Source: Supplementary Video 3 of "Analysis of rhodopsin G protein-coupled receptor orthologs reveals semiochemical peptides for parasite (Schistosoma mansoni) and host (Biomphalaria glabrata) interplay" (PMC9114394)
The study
The authors look for G protein-coupled receptors that are similar in the parasite's free-swimming miracidium larva and in the snail, then add candidate ligands of these receptors to miracidia in water and track their swimming.

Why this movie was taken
It is the serotonin (5-HT) assay, labelled "serotonin" in the frames. About 30 miracidia, roughly 2 h after hatching, swim in MilliQ water in a Petri dish; 2 µl of 5-HT is added to the central area. The stock is given as 5 nM in the methods but 5 mM in the discussion. MilliQ water is the negative control. Unstained transmitted light on an inverted microscope, single view, no fluorescent markers. The camera field is 2.500 × 1.875 mm; no scale bar is visible in the two frames seen. Recording was at 15 frames per second for 1 min before and 1 min after addition; the movie's playback timing and the frame of addition are not stated. The paper does not identify the large dark object in the frames.

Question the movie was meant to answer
Does miracidial swimming (path, speed, acceleration, time in view) differ before and after serotonin is added, or not?

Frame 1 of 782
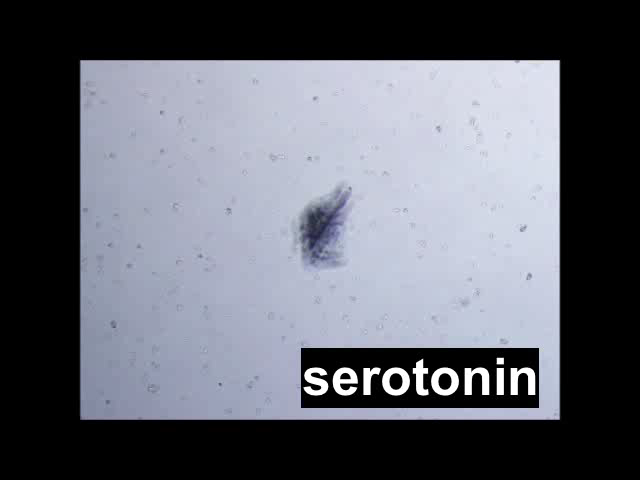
The system is the free-swimming miracidium of *Schistosoma mansoni*, a non-feeding larva roughly 150 µm long that lives on stored reserves such as glycogen and dies within about 12 hours unless it infects a snail (PMC11349301). Beating cilia on its epidermal plates drive it forward, while an orthogonal grid of circular and longitudinal body-wall muscle bends the body and helps it steer. Its nervous system links sensory endings, many of them at the anterior end, to these effectors. Other work puts miracidial swimming near 2 mm/s, so a larva could cross this 2.5 mm field in a second or two.

Serotonin acts largely through G protein-coupled receptors and stimulates movement in sporocysts and adult worms (PMC3894222). The assay asks whether adding it to the water changes the larvae's path, speed, acceleration or time in view. A change could come from sensing outside the body or from drug reaching nerves, muscle or ciliated cells; swimming alone would not separate these.

No miracidium is recognisable in the field now. With about 30 larvae spread through a pool much larger than the view, an empty field is expected and says nothing about inactivity. The specks are far too small to be larvae and are probably tissue particles left from the liver used to harvest the eggs. The central dark object, roughly 0.6 mm long, is probably a pen mark on the dish: the sister movies have marks of other shapes in the same place. Lengths here rest on the stated field width; a 1 mm bar in the FMRFamide movie would make them about a third larger. Whether serotonin is already present cannot be told from this frame.

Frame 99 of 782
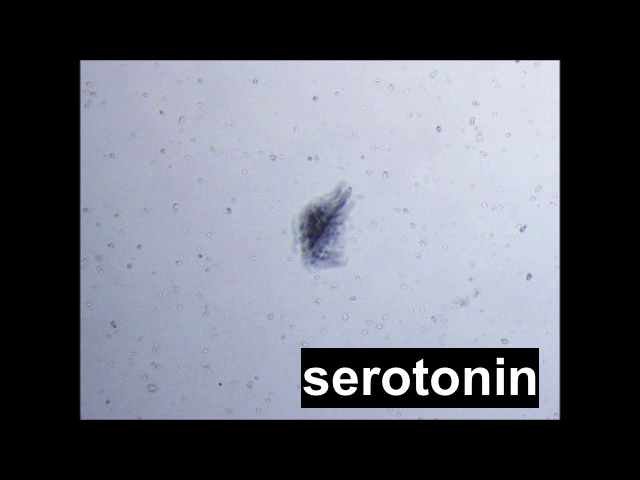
Miracidia cross this field repeatedly, each as a brief, fast transit. About eight visits fall between frames 5 and 93, some possibly by returning animals, and the view is empty for most of the time between them. No visit keeps a larva in view for more than about ten frames. Bodies are straight and slender, about 0.15–0.17 mm long, which fits extended larvae driven by their cilia, with circular body-wall muscle probably holding them elongated; motion during the exposure may add a little apparent length.

The larva at frames 83–87 shows the pattern well. It enters near the edge above the mark, sweeps past it on a gently bending path and covers 0.36–0.38 mm per frame. Other transits at 19–23, 41–43 and 55–59 give nearly the same 0.36–0.39, so steady ciliary cruising is the usual state here. Real-time playback at 15 frames per second would make this more than 5 mm/s, well above the speed known from other work, so the playback is probably accelerated.

The mark and the specks keep their places, so there is no sign of flow from an added drop. Nothing yet marks the addition of serotonin, so these transits are best read as baseline swimming.

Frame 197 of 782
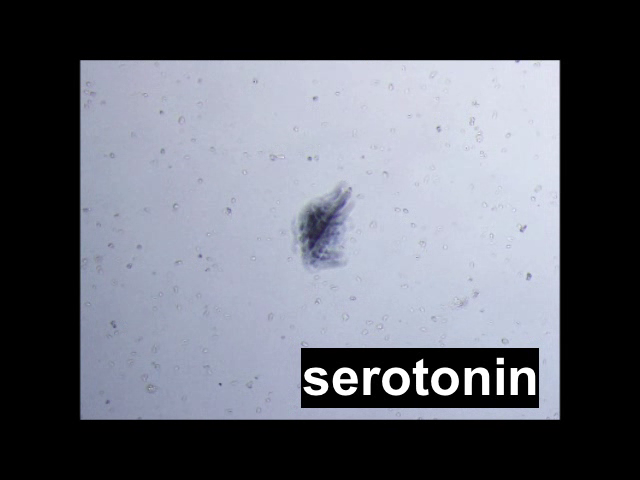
Miracidia swim independently here and at two very different speeds. From frame 107 to 131 one larva travels a long curve down one side of the mark and along the lower part of the field at only about 0.13 mm per frame, straight-bodied and about 0.14 mm long throughout. At 115–117 a second larva passes the same region at about 0.35 mm per frame. Both share the same water at the same moment, so the difference belongs to the larvae: slower ciliary beating, a more helical path or swimming partly out of the plane could explain it.

Other visits are fast. One larva crosses at 101–105, another covers the whole field diagonally from 157 to 163 at 0.36–0.40 mm per frame, and a further one crosses its wake at 161–163. A body appears at the edge at 187, and the field is then empty through 197.

Bodies stay straight, with only gentle turning, as expected of ciliary cruising without strong contraction. Slow swimming therefore exists before any sign of an added drop, which matters for judging whether serotonin slows larvae later. The still specks show that no flow has started.

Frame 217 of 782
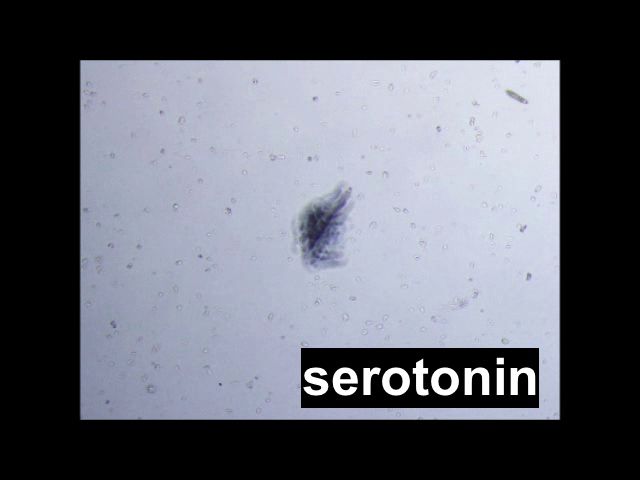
A miracidium is swimming into the field after a gap of nearly 30 frames without one. It is absent at frame 215 but wholly inside, near a far corner, at 217. Its farther end lies at least 0.23 mm inside the nearest edge, so sideways entry in two frames means more than about 0.1 mm per frame, which is consistent with the fast cruising seen in most earlier transits but does not establish it. It could also have risen into focus.

The larva is straight, slender and about 0.15 mm long, so its cilia are probably doing most of the work, with little steering by body-wall muscle. Its front end is not certain, leaving its heading open.

This could be a new larva or a returning one. The specks and mark have not moved since the start, so there is still no sign that a drop has been added and this is best treated as baseline swimming.

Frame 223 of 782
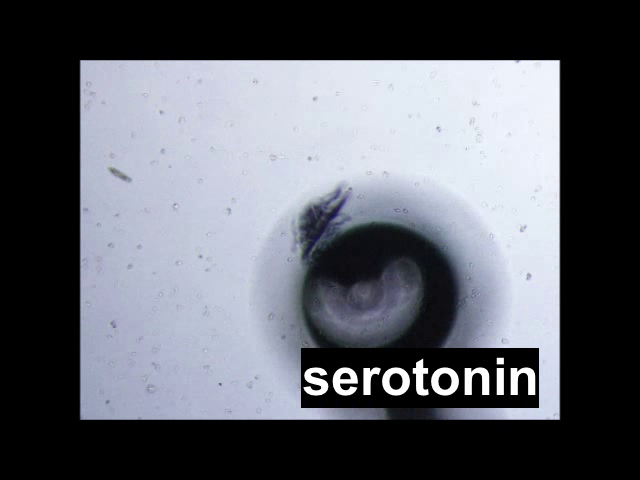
The miracidium cruises across most of the field while the tip that probably carries the serotonin moves in. It stays straight and slender along about 2.1 mm of gently curving path, at 0.35 mm per frame. That matches the fast baseline transits. Its body angle shifts without folding, so cilia are probably supplying the thrust while body-wall muscle makes small steering bends.

The large, blurred ring with a dark centre is probably the pipette tip; it first shows at the field edge by frame 219 and has reached the mark by 223. In the FMRFamide and buccalin movies of the same set the tip also arrives after roughly 225 frames, so these frames probably hold the stated minute before addition. That would make the cruising speed about 1.3 mm/s; spreading two minutes over all 782 frames would make it about 2.3 mm/s. Both are plausible for this larva, whereas real-time playback is not.

No release is visible, so this run is best read as baseline swimming. The larva does not reverse as the tip enters, and the specks stay put, giving no sign of strong flow at the floor. Later changes could reflect serotonin or disturbance from pipetting.

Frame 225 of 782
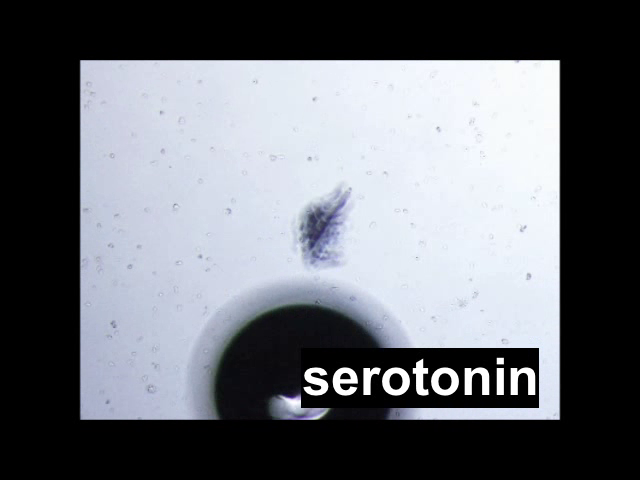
The miracidium has left the field, most likely by carrying on along its path rather than by responding to serotonin. At frame 223 its far end lay only about 0.27 mm from the nearest edge. At the roughly 0.35 mm per frame it had been covering, steady ciliary thrust would carry it out within a frame, so its absence by frame 225 needs no speeding up or avoidance turn. Its behaviour after leaving is unknown.

The probable pipette tip shifts more than half a millimetre by frame 224, then holds still. Its dark face with a bright, refracting spot could be a curved air–water surface or liquid at its mouth, but no release is visible. The specks and central object keep their places, so any flow has not dislodged material resting on the floor.

The tip also changes the light, and miracidia are light-sensitive in other work. Shading therefore joins mechanical disturbance as an alternative to serotonin for any change that follows. With no larva in view, there is no response to judge yet.

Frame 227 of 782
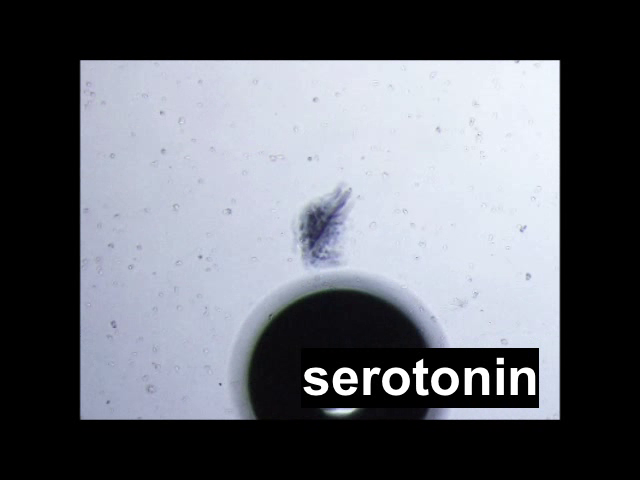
No miracidium is visible, so the larvae give no response to judge; serotonin delivery still seems to be under way. The probable pipette tip moves about 0.2 mm, mostly sideways to sit beside the mark, so it had paused rather than settled. Its rim looks narrower and sharper and its bright spot smaller, which could mean a change in height or in the liquid surface at its mouth, but no release can be seen.

The specks remain in place and show through the rim, as expected if they rest on the dish floor beneath the tip. Water at the floor is therefore not yet flowing.

If serotonin is released here, diffusion alone would take many minutes to carry it 1 mm. Early exposure would depend mainly on flow from the drop and on larvae swimming into it, so different larvae could meet very different doses. The field away from the tip looks brighter than at baseline, which is probably the camera compensating for the dark tip; the real change for a light-sensitive larva is the shadow beneath it.

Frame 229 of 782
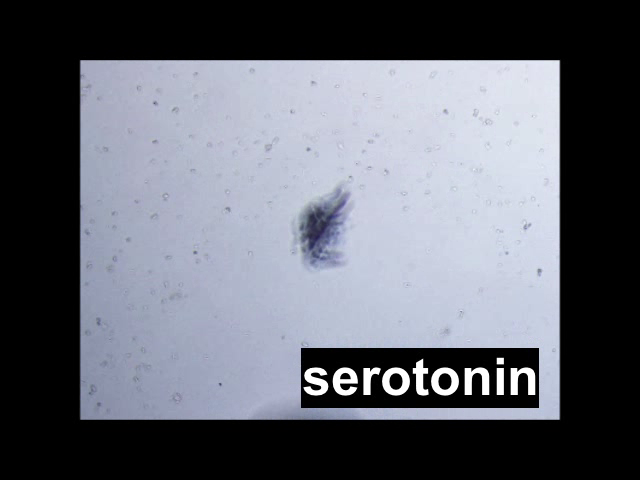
Water around the larvae's arena has just been pushed aside, so serotonin has probably been delivered. By frame 229 the probable pipette tip has withdrawn except for a faint blur at the nearest edge, and many floor specks have been displaced, by about 0.02–0.07 mm where they can be matched beside and above the tip's former place. Close to that place the floor is now poor in specks. The mark and some specks stay fixed, ruling out a stage shift.

In the FMRFamide and buccalin movies a speck-free disc likewise appears as the tip leaves, so the clearing is best explained by the mechanical push of the expelled drop, whatever it contains. An expelled drop would carry serotonin far faster than diffusion, probably unevenly. No drug boundary is visible, so exposure is inferred.

No miracidium is in view to show a response. Swimming soon after this could combine drug sensing, passive drift and mechanical stimulation. The light has almost returned to its level before the tip came, so a lasting change in illumination is unlikely to contribute.

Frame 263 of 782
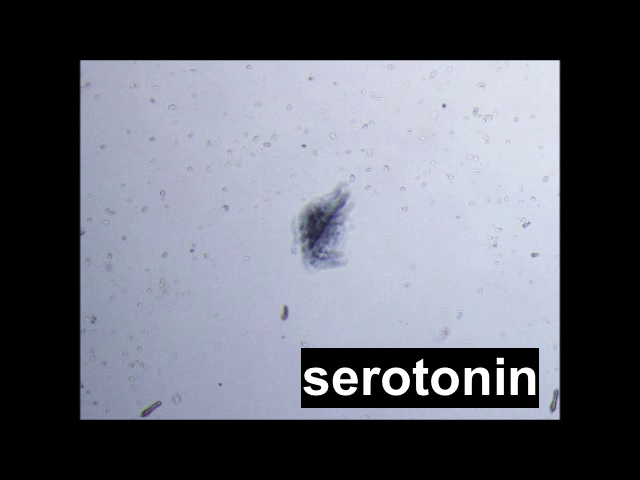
Miracidia now occupy the field almost continuously and bend far more than before the probable serotonin delivery. From frame 235 on, one to three larvae are in view at nearly every moment, averaging about 1.7, against 0.4 before the tip arrived, when the field was empty nearly two-thirds of the time. Repeat visits by a few larvae could contribute.

Bodies are visibly curved at 235, 241 and 245. At 249–251 a larva beside the mark is hooked almost into a C and barely advances. Pre-delivery larvae stayed straight. Body-wall muscle on one side is probably contracting more, swinging the larva round so that ciliary thrust turns it instead of carrying it away. Several bodies are also only about 0.10–0.11 mm long, through contraction or tilting.

The specks are nearly still from 231 on, drifting only about 0.01–0.02 mm by 263, so these larvae are swimming rather than being swept along. Serotonin could be promoting muscle activity, as it does in sporocysts and adults, or altering sensory-guided turning. The burst of flow is an alternative. The FMRFamide and buccalin movies of this set also fill with larvae after the drop, so the gathering is not peculiar to serotonin.

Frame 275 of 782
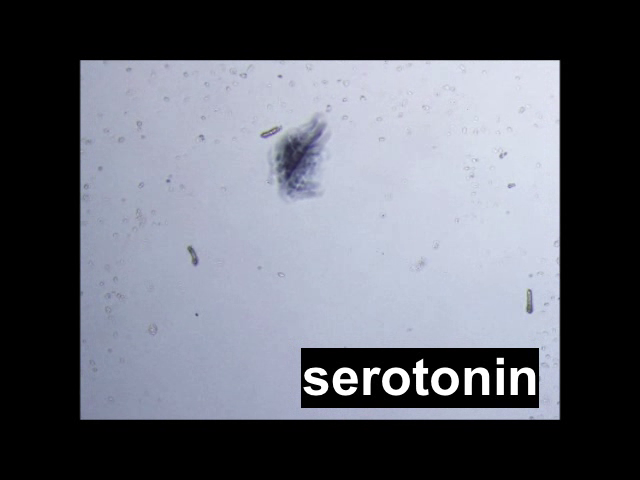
The miracidia keep swimming in the central area after the probable serotonin addition, with two or three visible at each sampled moment, while the dish itself is being moved. The mark and specks shift together in changing directions, ending about 0.4 mm away with their spacing preserved, so this is handling, not water flow.

Measured against the mark, what looks like one larva approaches it from frame 265 to 275, advancing only about 0.06–0.12 mm per frame, versus 0.35–0.40 for most pre-addition larvae; one baseline larva was equally slow, so slowness alone is not new. Its body angle swings back and forth, consistent with asymmetric muscle contraction steering a winding path. Another larva bends at frame 273, then covers about 0.4 mm in two frames, if it is the same animal.

Serotonin could be favouring slower, winding paths, but dish movement may also stimulate larvae or keep them in view, so sightings during the move are weaker evidence of a response than those before it.

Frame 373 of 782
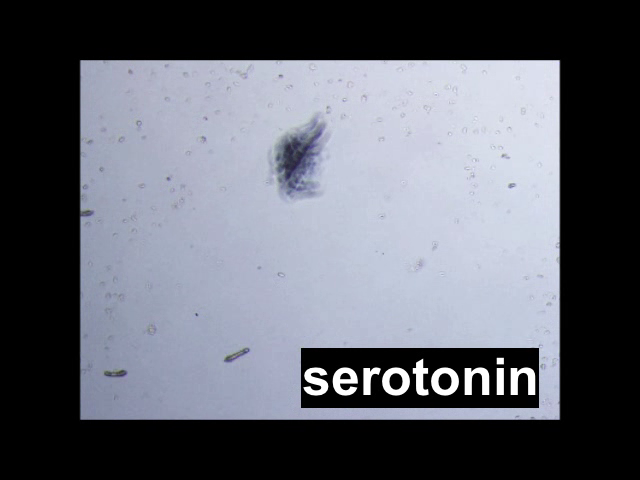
The miracidia stay gathered in this area while the dish is still, so continuing movement of the dish cannot be what keeps them here. The view holds about 2.2 larvae on average, up to four or five at once, but with brief empty moments near frames 311–313 and at 359. That is roughly five times the density before delivery. Larvae must be entering more often, staying longer or both, although the earlier shift could have brought a cluster into view.

Their pace is now mixed. Some cruise at 0.30–0.35 mm per frame, while others make only about 0.1–0.2; one at 349–357 creeps along the side of the field, turning sharply between frames. Curved bodies recur at 289–307 and 323, yet most are straight and about 0.14 mm long. Body-wall muscle is evidently bending and relaxing, so paralysis or lasting contraction is unlikely. At 325 two larvae overlap or touch and then part.

Slower, more winding swimming would by itself lengthen visits. With host-snail water, larvae also slow, turn more and accumulate (PMC9589101), so serotonin may be engaging a similar local-search mode. Attraction, or an after-effect of stirring and handling, remains possible.

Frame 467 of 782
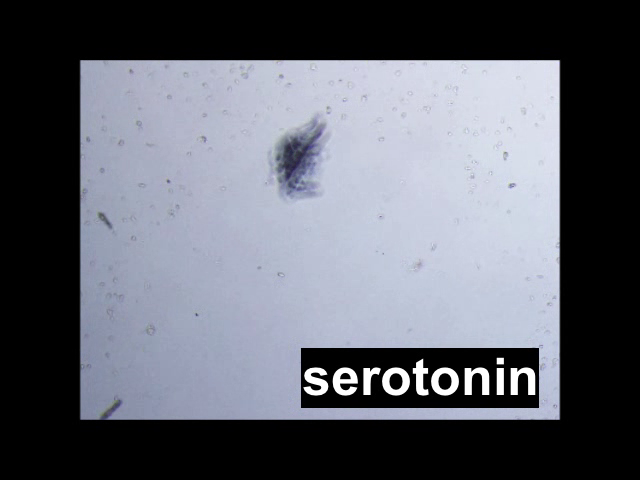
The miracidia are still swimming actively in the central area, and their number is not falling. About 2.4 are in view on average with the dish still, five together at frames 429 and 445, and only moments such as 379 and 423 are empty. Counts swing within a few frames, as expected of quick arrivals and departures rather than a fixed cluster.

Several larvae cruise at 0.29–0.36 mm per frame, for instance at 385–403 and 409–415, close to the baseline pace, so vigorous ciliary thrust is intact. Another at 407–417 makes only 0.11 on an almost straight course, showing that slow progress is not always due to turning. Curved bodies appear at 375 and 383 and are fewer later, and most larvae are straight, so muscle is not held in contraction.

Pairs touch or cross at about 387, 455 and 459 and separate again at once, giving no sign of adhesion. The paler, softer larva at 389 is probably swimming at another depth.

Continued activity argues against rapid paralysis by serotonin. The sustained crowding fits local retention, but in the absence of a water control it could still follow from the added drop itself.

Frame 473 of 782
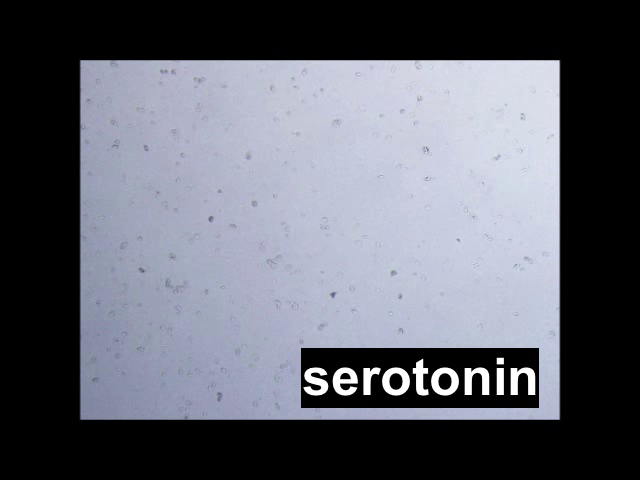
The miracidia have not left this area by swimming. The dish is being repositioned, and the view moves away from the two seen at frame 467. By 468 the dark object and specks have shifted together by about 0.25 mm, enough by itself to carry both larvae out of view, so their loss shows neither escape nor inhibition. The shift reaches about 1.9 mm by 472 and stops by 473. The specks keep their spacing, so this is not water flow.

No larva is recognisable in the new area at 471–473. That fits larvae gathered around the previous spot, but about 30 in a whole dish would usually leave a field this size empty, and a few frames are too few to tell. Serotonin exposure here may also differ.

The operator may be searching for larvae, which would make later counts depend on where the view is steered. Time in view across this move therefore cannot be read as behaviour, and the jolt could itself stimulate the larvae.

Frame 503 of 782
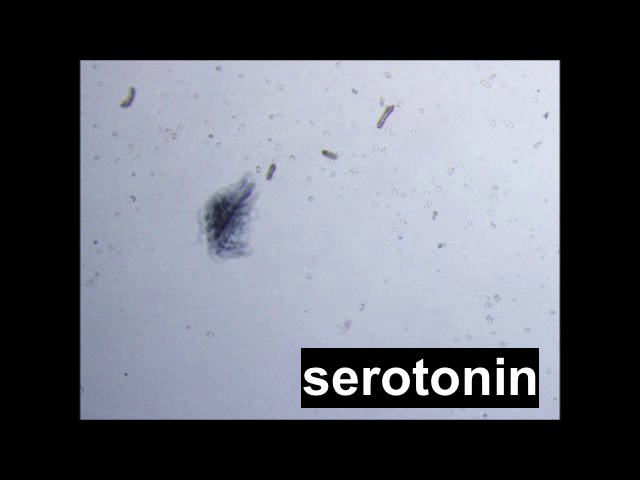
The miracidia are sparser away from the delivery site and dense beside it. As the dish is moved, no complete larva is recognisable in the outer water from frame 473 to 483. At 485–489 a dark, shaded rim with a thin line running on from it comes into view, probably the edge of the water pool, and a single larva swims less than a millimetre from it. One or two are present on most of the way back.

When the mark returns, three larvae are in view at 501 and four at 503, three of them on one side of it. Two are only about 0.09 mm long and a third is curved, while the fourth is straight at about 0.13 mm. Body-wall muscle is probably shortening and bending some of them, although tilting could also make them look short.

The pool is thus far smaller than the dish, which raises the expected number of larvae per view. In this group's protocol larvae are put in a shallow pool in the central part of the dish (PMC6358113). Crowding where serotonin was probably released, compared with emptier outer water seen moments earlier, fits attraction or turning that retains larvae. The operator steering back to a crowded spot could exaggerate it.

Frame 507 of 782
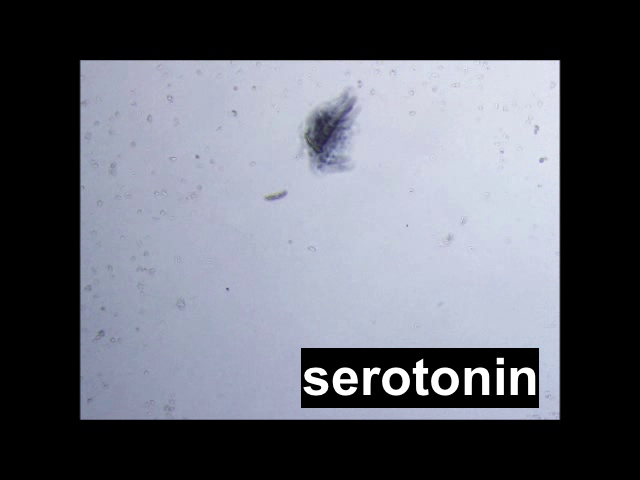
The miracidia keep swimming briskly near the mark while the dish moves a further 0.7 mm or so. Measured against the mark from frame 503 to 504, even the nearest possible matches give larvae 0.24–0.3 mm of travel, somewhat below the 0.35–0.40 mm per frame of most baseline transits. The matches point in different directions, so water lagging behind the dish is unlikely to explain them all. These rough values argue against a general loss of ciliary thrust.

The visible larvae are now about 0.12 mm long, so the earlier shortening was brief or due to tilt, with no sign of lasting contraction.

One larva touches the mark's outline at 504 and one overlaps it at 507. The latter is sharp against a blurred mark, as expected if the mark lies on the dish at another depth, so overlap is not contact. Sightings fall from four to two, but the moving view can account for that.

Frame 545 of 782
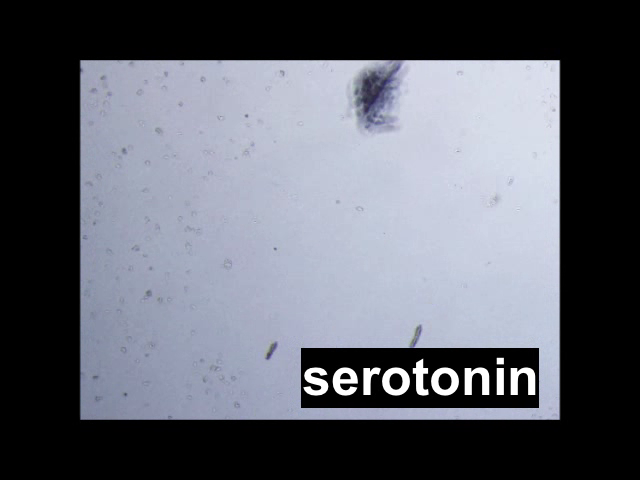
Miracidia are active well beyond the mark on this side of the pool. Nearly every moment from frame 509 to 541 shows one to three larvae while the view travels through areas without the mark, and two are in view when it returns at 545, more than 1 mm from it. The gathering is therefore not tight. Serotonin or stirring may have kept larvae over a wider zone, or they may be dispersing; alternatively, the operator may be following larvae, which would inflate these counts.

Most bodies remain straight and slender, with slight bowing in one at 545. The larva at 529–533 looks broader and about 0.1 mm long, perhaps briefly shortened by body-wall muscle or tilted. There is still no sign of general lasting contraction.

The faint curved line at 529–533 resembles the thin line that ran on from the shaded rim at 485, so it is probably the pool's margin or a residue left by it rather than a serotonin boundary. A larva swims close beside it, so larvae reach the margin and could be turned back there. Specks near the mark return with their spacing kept, so handling has hardly stirred the floor layer.

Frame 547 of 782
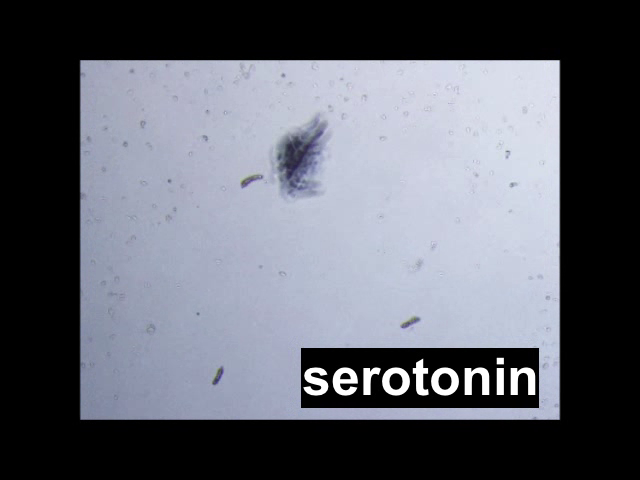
The miracidia are swimming forward and steering while the dish moves about 0.5 mm. Measured against the specks, and assuming the nearest matches are the same animals, one larva advances about 0.24 mm in two frames along its own long axis. The other covers about 0.55 mm while its body turns by some 35–40°, and its displacement points midway between its two headings, as expected of a smooth arc. Cilia probably supply the thrust, with asymmetric body-wall contraction making the turn. Both moved opposite to the dish, so lagging water may inflate these values, but their unequal travel argues against drift alone.

A third larva, curved and about 0.13 mm long, now lies within 0.1 mm of the mark, where none was visible at 545. It could have swum in from just outside the view or from beside the mark.

Rough speeds of 0.12 and 0.28 mm per frame fall below the 0.35–0.40 of most pre-addition transits and give no sign of speeding up under serotonin. One baseline larva was as slow as the slower of these, so two animals cannot establish slowing.

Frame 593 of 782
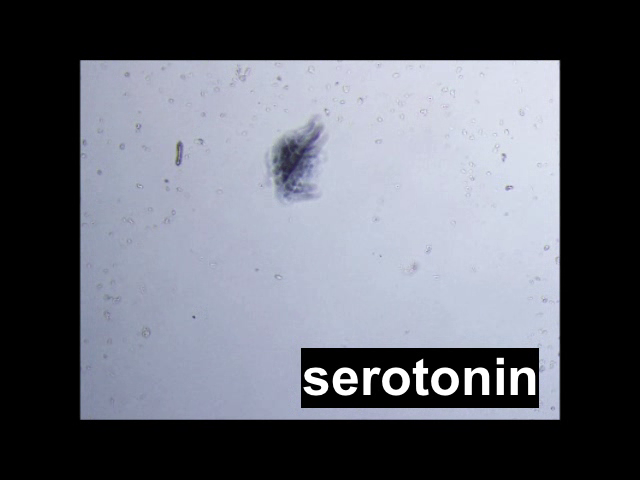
The miracidia keep passing through the central area now that the dish is almost still, so moment-to-moment steering of the view cannot explain these sightings. One to four are visible at every moment, about two on average. Turnover is quick: three swim within about 0.5 mm of the mark at frame 578, with a fourth farther off, yet only one remains in view by 593. A larva meets or overlaps the mark's outline at 555 but is not there at 562, so nothing suggests lasting attachment.

The speeds explain the turnover. Four tracks between 563 and 581 run at 0.32–0.34 mm per frame, only slightly under the usual baseline pace, while another larva at 551–561 makes 0.12. Ciliary thrust is therefore not generally depressed at this stage, and high numbers here need frequent arrivals or returns, not merely slow passage.

Most bodies are straight or gently curved. One at 585 is dark, curved and only about 0.06–0.09 mm long. It is scarcely wider than the others, so tilting out of the plane is probably at least as likely as strong muscle contraction.

Serotonin could be promoting turns that bring larvae back, but the operator may simply have stopped over a crowded spot, and handling remains an alternative.

